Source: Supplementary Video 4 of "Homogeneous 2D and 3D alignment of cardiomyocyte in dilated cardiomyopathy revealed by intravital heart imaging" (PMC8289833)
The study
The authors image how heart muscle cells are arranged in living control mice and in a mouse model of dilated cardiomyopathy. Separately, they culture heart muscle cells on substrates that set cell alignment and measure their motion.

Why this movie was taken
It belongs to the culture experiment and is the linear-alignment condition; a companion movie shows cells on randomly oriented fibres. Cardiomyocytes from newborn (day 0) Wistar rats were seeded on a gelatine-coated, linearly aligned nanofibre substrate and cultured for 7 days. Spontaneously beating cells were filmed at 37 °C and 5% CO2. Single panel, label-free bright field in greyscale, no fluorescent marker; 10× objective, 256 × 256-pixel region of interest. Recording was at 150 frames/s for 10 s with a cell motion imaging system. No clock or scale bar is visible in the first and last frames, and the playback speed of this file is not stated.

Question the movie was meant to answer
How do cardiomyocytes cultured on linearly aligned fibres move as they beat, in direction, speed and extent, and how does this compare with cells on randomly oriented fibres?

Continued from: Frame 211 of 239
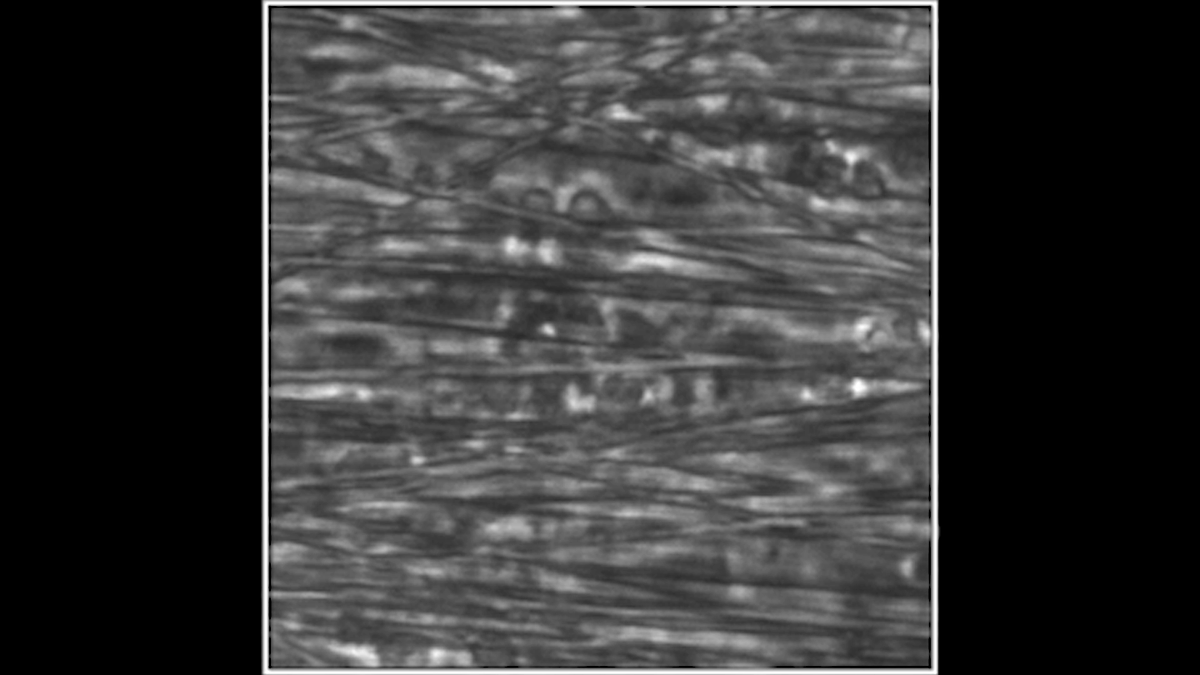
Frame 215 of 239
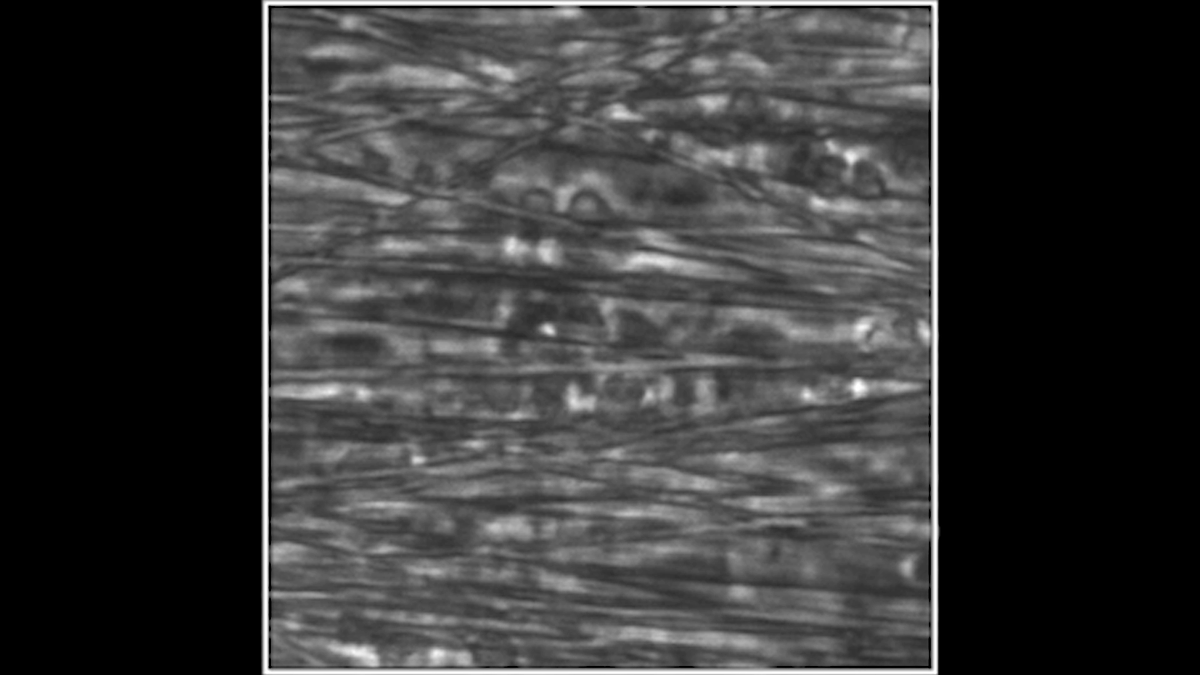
The myocytes have nearly finished relengthening after their second beat. The fast recoil gives way to a slow tail, with displacement falling from about a quarter to about a tenth of its peak. The bright refractile edge and the small spot at the rounded body's far end take a last small step back along the fibres, the next patch follows, and the cell body on the same side is already still.

Calcium has probably returned close to its diastolic level, leaving few cross-bridges attached and passive tension near balance. The slow tail repeats the one after the first beat, so it belongs to these cells and their attachments rather than to chance; viscous creep and late calcium removal remain equally possible.

From first visible movement to this near-rest state took about 20 frames, or ten distinct images, as in the first beat: under 0.07 s if the images are consecutive recordings, or about 0.8 s if ten seconds are condensed. The first is too short for an ordinary rat heart-cell twitch.

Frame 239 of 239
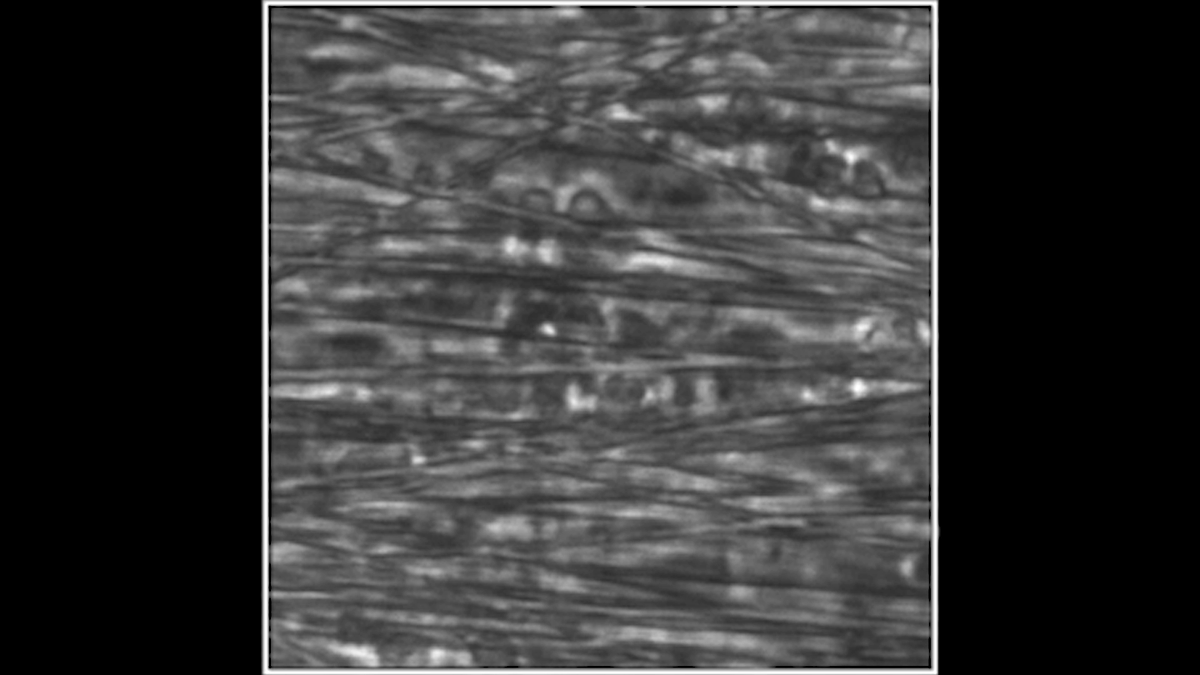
The myocytes that beat have most likely stayed in diastole since their second relaxation, with calcium held low and pacemaking cells drifting toward threshold. The slow tail dies away, and the refractile edge of the mid-field strip, the small spot at the rounded body's far end and the cells across the fibre end close to where they started. A shift of a few hundredths of the beat's extent remains, but it is shared by cells that never beat, so it is a slight drift of the whole view. Only about 44 frames have passed since that beat began, against 116 between the two onsets, so no third beat was due and regularity stays untested.

Over the whole movie, coordinated groups of myocytes shortened, peaked briefly and recoiled twice, to the same extent, about 1.3% of the field width at the clearest edge. Motion along the fibres was three to four times the motion across them, and neighbouring groups closed in on shared still points rather than all moving one way. That fits myofibrils aligned with the fibres, though sarcomeres were never resolved. Speed in real units needs the playback rate and a scale, and whether alignment causes this directionality needs the random-fibre movie.

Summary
Neonatal rat cardiomyocytes on aligned fibres beat spontaneously: in general, depolarisation raises calcium, myosin shortens sarcomeres, and calcium removal allows elastic recoil. Here the cells were quiet until a first stroke began at frame 79. It peaked near frame 87, had recoiled to about a fifth of its extent by frame 95, and ended in a slow tail that was nearly gone by frame 129. A second beat began at frame 195, peaked near 203, was down to a quarter by frame 211 and died away by frame 239. The two beats match closely in extent, direction and recruited cells, and resting positions are recovered each time. Both strokes were faster than both recoils, and each peak was rounded, with no long hold. Motion was not confined to one side: the mid-field strip and strips on one side moved one way, while the strip's opposite end and cells across the fibre moved inward against them, and smaller patches farther off joined in the same image. Each recorded image appears twice, so the 239 frames hold 120 moments. If those are consecutive at 150 per second, the file covers 0.8 s, with onsets 0.4 s apart (155 per minute); if ten seconds are condensed, onsets are nearly 5 s apart. The stroke and recoil, about four images each, would then last under 30 ms or about a third of a second; rat engineered heart tissue took about 67 and 92 ms (PMC4160570), so recorded images were probably skipped, by an unknown number. Calcium, voltage and sarcomeres were not seen.

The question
Largely answered for direction, partly for extent, not for absolute speed. About a third of the field moves visibly at peak, and there motion along the local fibre axis is three to four times motion across it. The clearest edge moves about 1.3% of the field width; one compressed stretch shortens by about 5% and a dark body between two refractile edges by nearly 6%. The fastest stroke step is about one and a half times the fastest recoil step. The companion movie on random fibres, measured the same way, shows only about 3% of the field moving that far, with little common axis. That fits substrate alignment organising the motion into one direction and a larger coordinated extent, but it is one field of each. True speed and distance need a confirmed playback rate and a scale.

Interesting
First, neighbouring groups close in on shared still points, so the cells in between are probably the ones shortening while cells beyond them are stretched. Some bodies also fade or change brightness at peak, perhaps because they thicken or leave focus. Confidence is high for the converging motion, moderate for which cells drive it. Strain maps with calcium imaging and cell-type staining would test it.

Second, patches separated by nearly still cells start, peak and recoil in the same images. Electrical coupling explains this more easily than drag, although fibres could transmit force. Confidence is moderate. Voltage imaging at full frame rate, with a gap-junction blocker, would separate them.

Third, relaxation is slower than contraction and ends in a slow tail in both beats. It could reflect viscous creep or late calcium removal; in human stem-cell cardiomyocyte sheets a slow relaxation phase was tentatively linked to sodium-calcium exchange (PMC7511828). Confidence is high for the tail, low for its cause. Simultaneous calcium and motion recordings, with exchanger inhibition or softer fibres, would test it.

